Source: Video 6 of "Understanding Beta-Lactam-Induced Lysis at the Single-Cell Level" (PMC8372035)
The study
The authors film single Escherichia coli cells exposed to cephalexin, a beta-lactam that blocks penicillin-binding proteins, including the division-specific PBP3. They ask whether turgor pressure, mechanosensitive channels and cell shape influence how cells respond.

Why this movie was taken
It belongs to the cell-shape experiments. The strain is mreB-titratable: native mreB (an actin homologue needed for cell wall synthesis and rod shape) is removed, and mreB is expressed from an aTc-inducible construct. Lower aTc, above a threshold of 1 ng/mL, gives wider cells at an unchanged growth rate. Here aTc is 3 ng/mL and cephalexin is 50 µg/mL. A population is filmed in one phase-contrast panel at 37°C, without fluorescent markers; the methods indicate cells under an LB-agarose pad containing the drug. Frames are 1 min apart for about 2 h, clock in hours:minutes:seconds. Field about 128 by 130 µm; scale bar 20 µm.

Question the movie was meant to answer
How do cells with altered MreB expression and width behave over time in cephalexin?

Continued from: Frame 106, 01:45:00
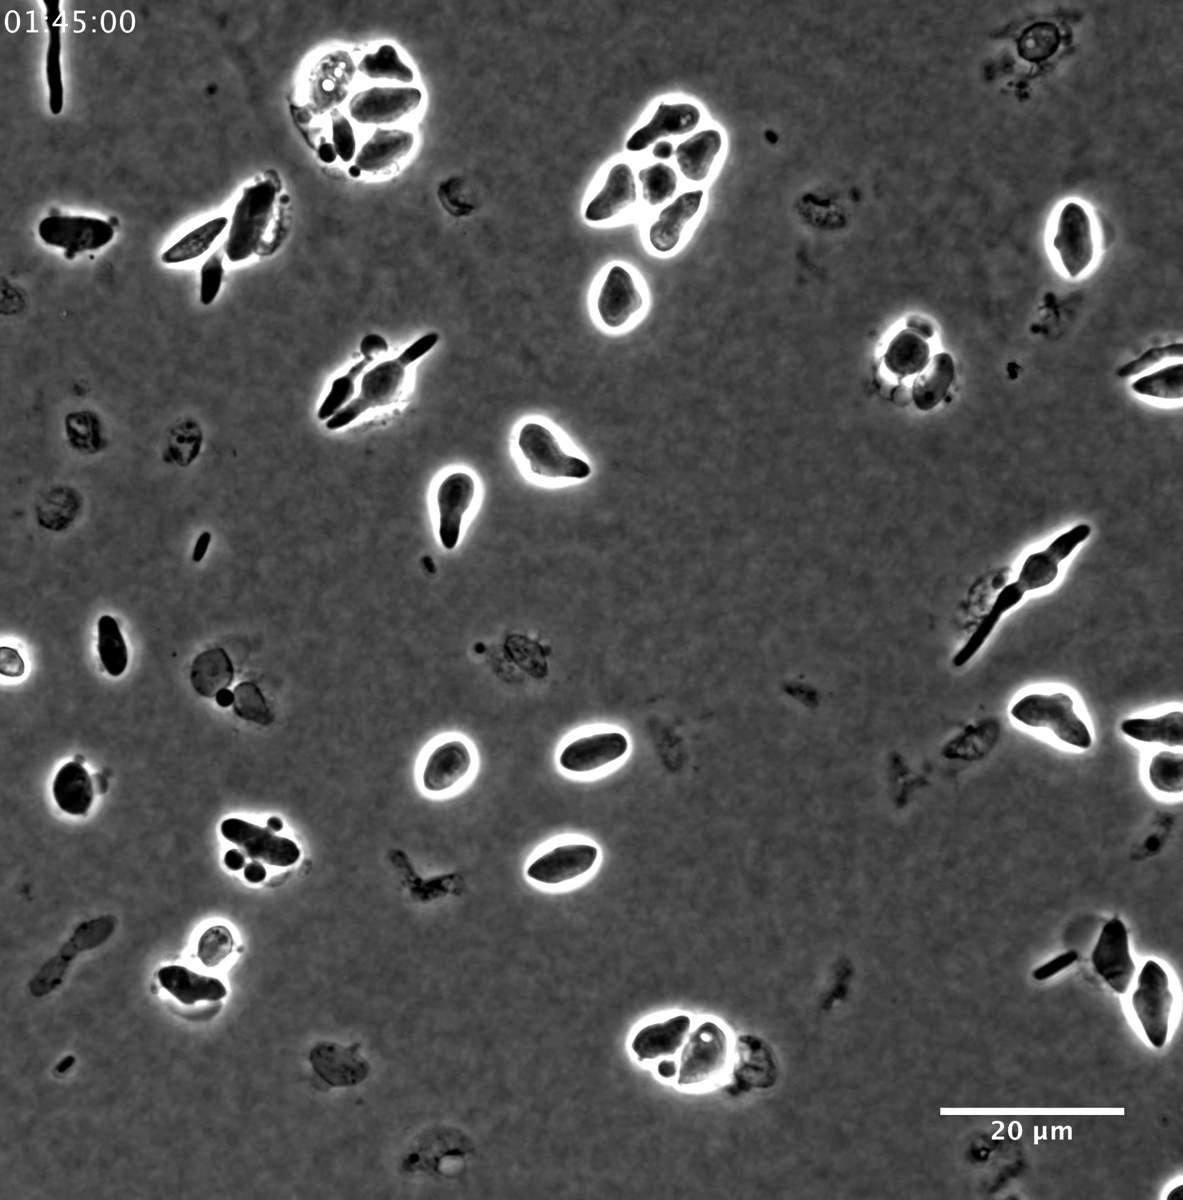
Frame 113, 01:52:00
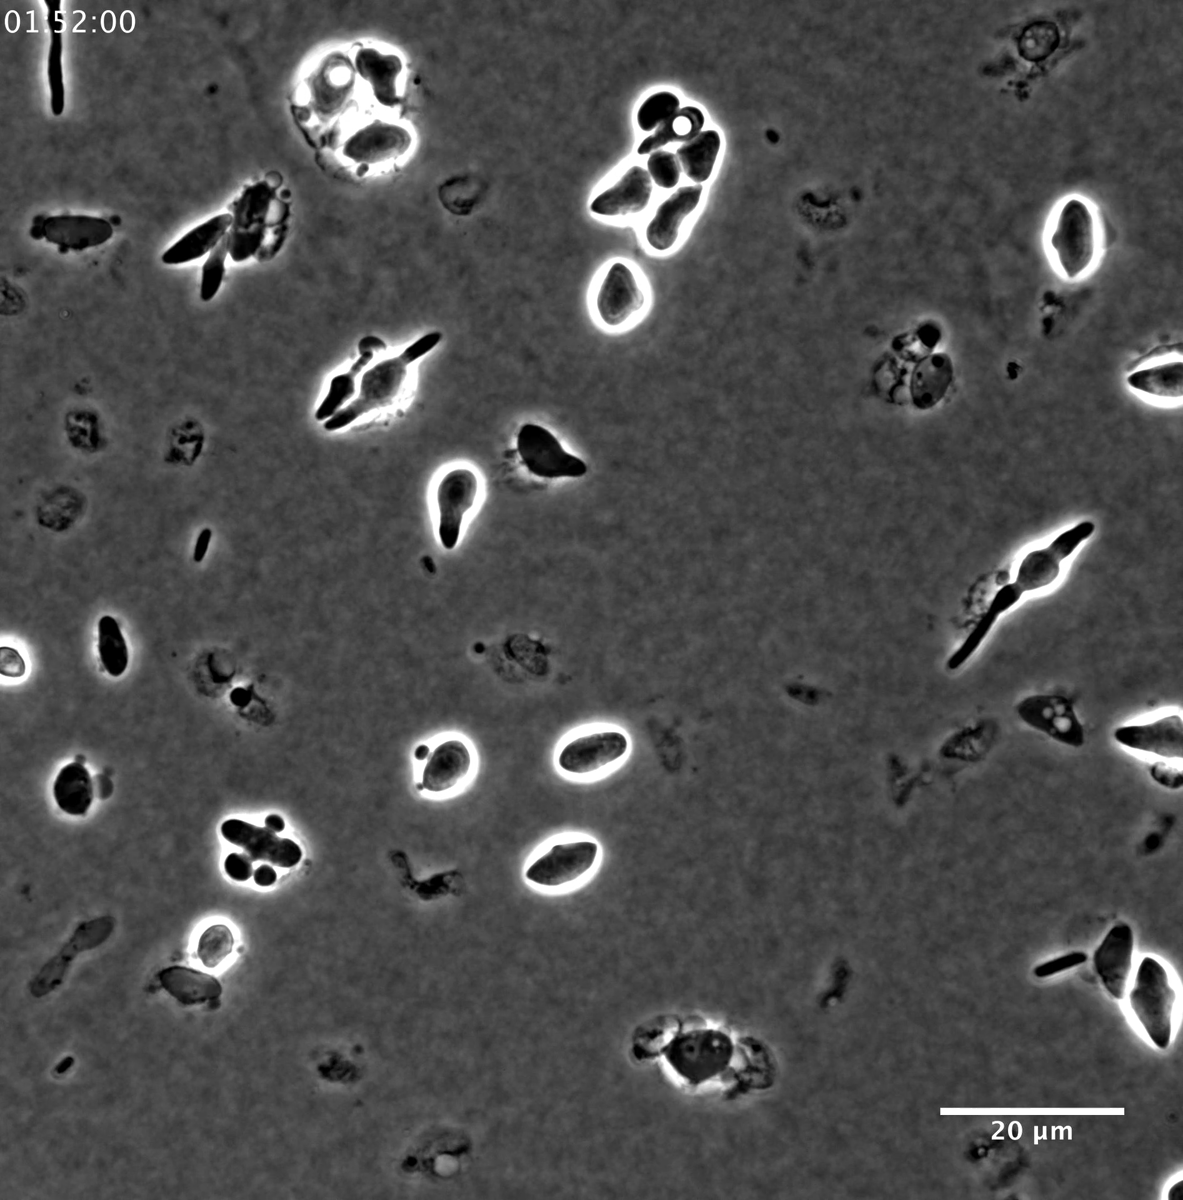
Lysis stays fast, with at least eight cells leaking or bursting in seven minutes, and one bent cell suggests how bright inclusions form. It is intact at 01:47:00, then darkens as a large bleb emerges by 01:48:00. While the bleb grows to about 6 µm, rounded inclusions open and enlarge in the body by 01:50:00. The bleb vanishes by 01:51:00 and the body fades. Probably cytoplasm drains into the bleb, and the shrinking remainder leaves fluid-filled spaces within the wall. A clustered cell likewise gains a rounded bleb and a large inclusion by 01:47:00, but persists to the end.

Loss of neighbours again precedes change. The last dense cell of the isolated trio collapses by 01:46:00, ten minutes after its rounded partner burst. When one clustered cell lyses by 01:47:00, its inclusion-bearing neighbour becomes rounder, then leaks by 01:50:00; lost support may have hastened that, though it already looked damaged. Another bent cell blebs by 01:50:00 and leaks by 01:52:00, whereas an oval elsewhere keeps a small bleb while staying dense, so its membrane is probably still sealed.

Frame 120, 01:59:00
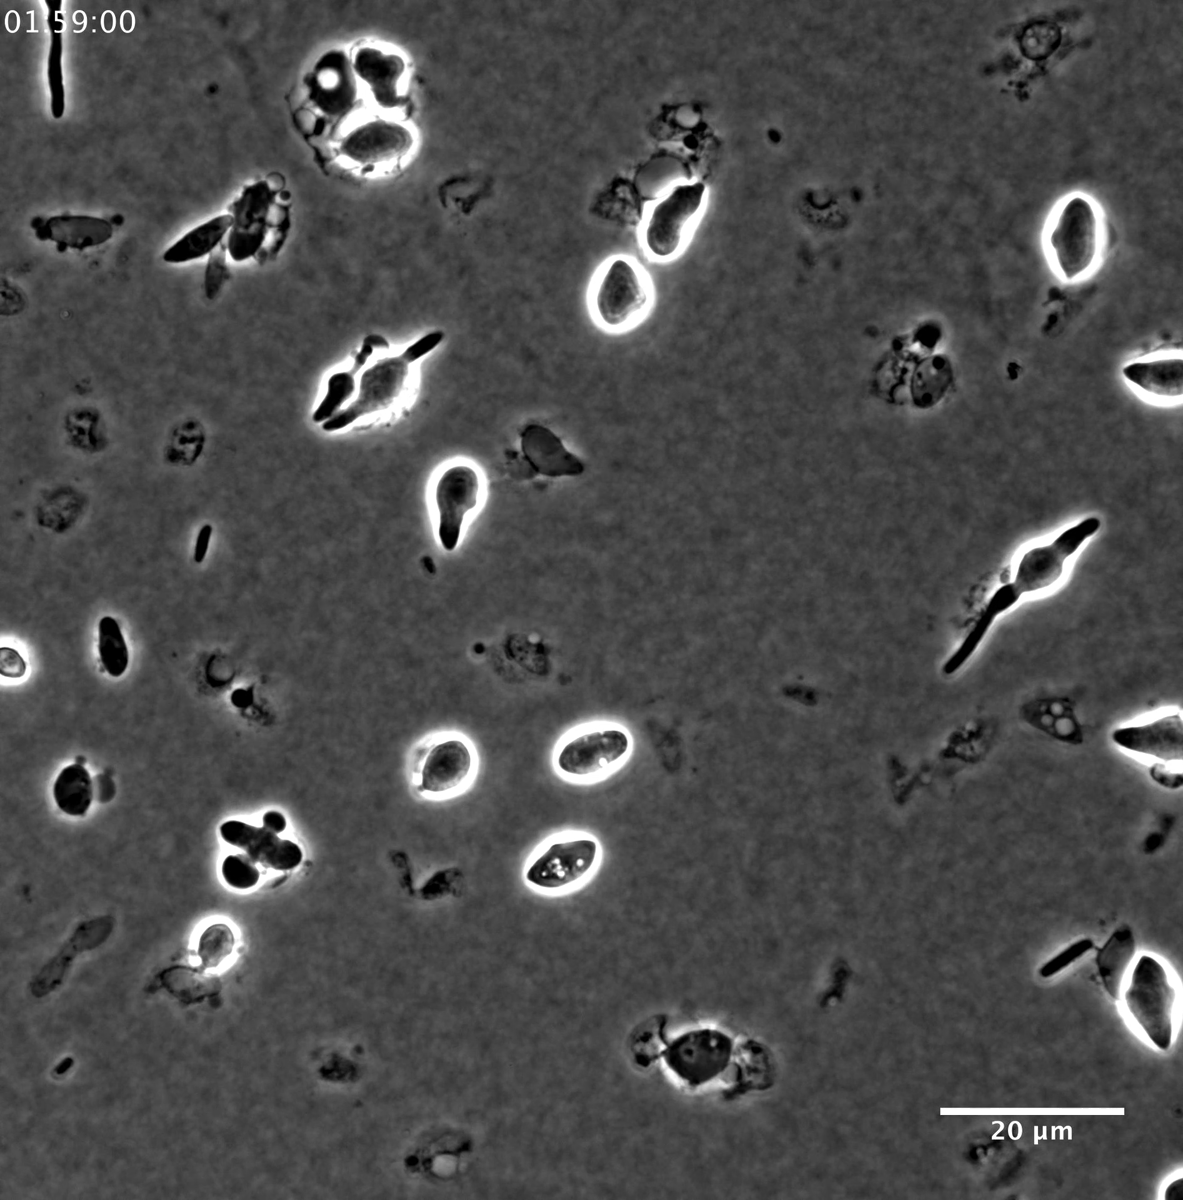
The most striking failure is now collective: in one crowded cluster, four neighbouring cells, one of them already carrying a large bleb, collapse together within a minute or two. All are dense at 01:52:00; by 01:53:00 two are debris and two are dark and losing contents, and these pale by 01:54:00, yet one constricted cell survives beside them. Probably one rupture removed the mutual support holding back similarly weakened walls, though shared age and damage could also synchronise them. This weakens my earlier view that failure is essentially cell by cell.

Leakage elsewhere comes in stages. The already dark, pointed cell near the centre fades only between 01:54:00 and 01:56:00, so residual contents escaped later. An inclusion-bearing cell in the rounded cluster darkens further between 01:56:00 and 01:58:00 beside a dark bleb that swells and then vanishes by 01:58:00.

One oval loses its small bleb by 01:57:00 but stays dense, suggesting that its membrane resealed. Two nearby ovals gain bright inclusions, probably early damage. The bulged filament lengthens slightly, still undivided.

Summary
These *E. coli* cells keep growing while cephalexin, by inhibiting PBP3, probably stops septum completion. Limited MreB lets growth widen the cell as well as lengthen it, until turgor drives the membrane through weak wall. At 00:00:00 most cells are stubby, dense ovals or rods. Ovals and rods then grow at a similar pace: the typical cell doubles its area in the first hour, about half again as long and a third wider, without visibly separating. Many waists fill out by 00:31:00, and some mid-cells bulge from about 00:39:00. The first cell leaks by 00:02:00 and is a ghost by 00:07:00, but only about six are lost in the first hour, including the giant's stepwise leak and bleb (00:41:00–00:48:00). From 01:01:00 lysis accelerates, to more than one cell a minute after 01:26:00, and stays fast through a cluster's collapse at 01:53:00. Some cells burst within a minute or two; others carry sealed blebs for many minutes before leaking. Bright inclusions mark a stressed cytoplasm, sometimes transiently. By 01:59:00 most of the population is ghosts or debris, leaving perhaps a fifth to a quarter still dense, including widened ovals and the bulged filament.

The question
Partly answered. At 3 ng/mL aTc, these cells stop dividing, grow wider as well as longer, bleb, and lyse at very different times over two hours. The frames at 00:31:00 (growth without separation), 01:14:00 (widening and blebs), 01:40:00 (rapid lysis) and 01:59:00 (few survivors) show this clearly. Bulging often occurs near mid-cell, but blebs also emerge from flanks, and ovals can fail without any obvious bulge. Flank failures would fit the holes seen in the wall of *mreB*-repressed cells in other work (PMC11222570). Width does not set lysis time alone: some wide cells survive and some slender ones lyse. In the study's wild-type movie, cells about 1 µm wide become long, slender filaments in cephalexin, so the widening is probably not due to the drug alone. This movie cannot show that low MreB or width changes lysis, because it has no other aTc dose, no drug-free control and no MreB label.

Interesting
First, two of the tiny bodies I suggested were minicells or remnants wake late and grow into slender rods: one stays near 2.2 µm for about 40 minutes, then reaches about 6 µm; another stays near 2 µm for over an hour, then reaches about 4 µm. Both are intact at 01:59:00. Their late start may be what spared them, since beta-lactam lysis rises with growth rate in other work (PMC10333910); narrowness, which lowers wall tension, is an alternative guess. The growth and delay are fairly certain, the protection is not. Scoring survival against both growth onset and width, over a longer movie with DNA and MreB labels, would separate them.

Second, girth increases strikingly in many ovals, from about 2 µm to 4–5 µm by 01:36:00, while tips of spindles and the bulged filament stay narrow. Inert poles may persist while the middle yields. The pattern is clear; its cause is uncertain. Fluorescent D-amino acid pulses, with and without drug, could map insertion.

Third, touching cells change shape or fail after neighbours lyse (01:27:00–01:53:00), possibly through lost support. Four of five cells in one cluster collapse almost together. Confidence is low, since neighbours may be sisters of the same age. Comparing neighbour and isolated-cell lysis timing after laser killing one cell would test it.

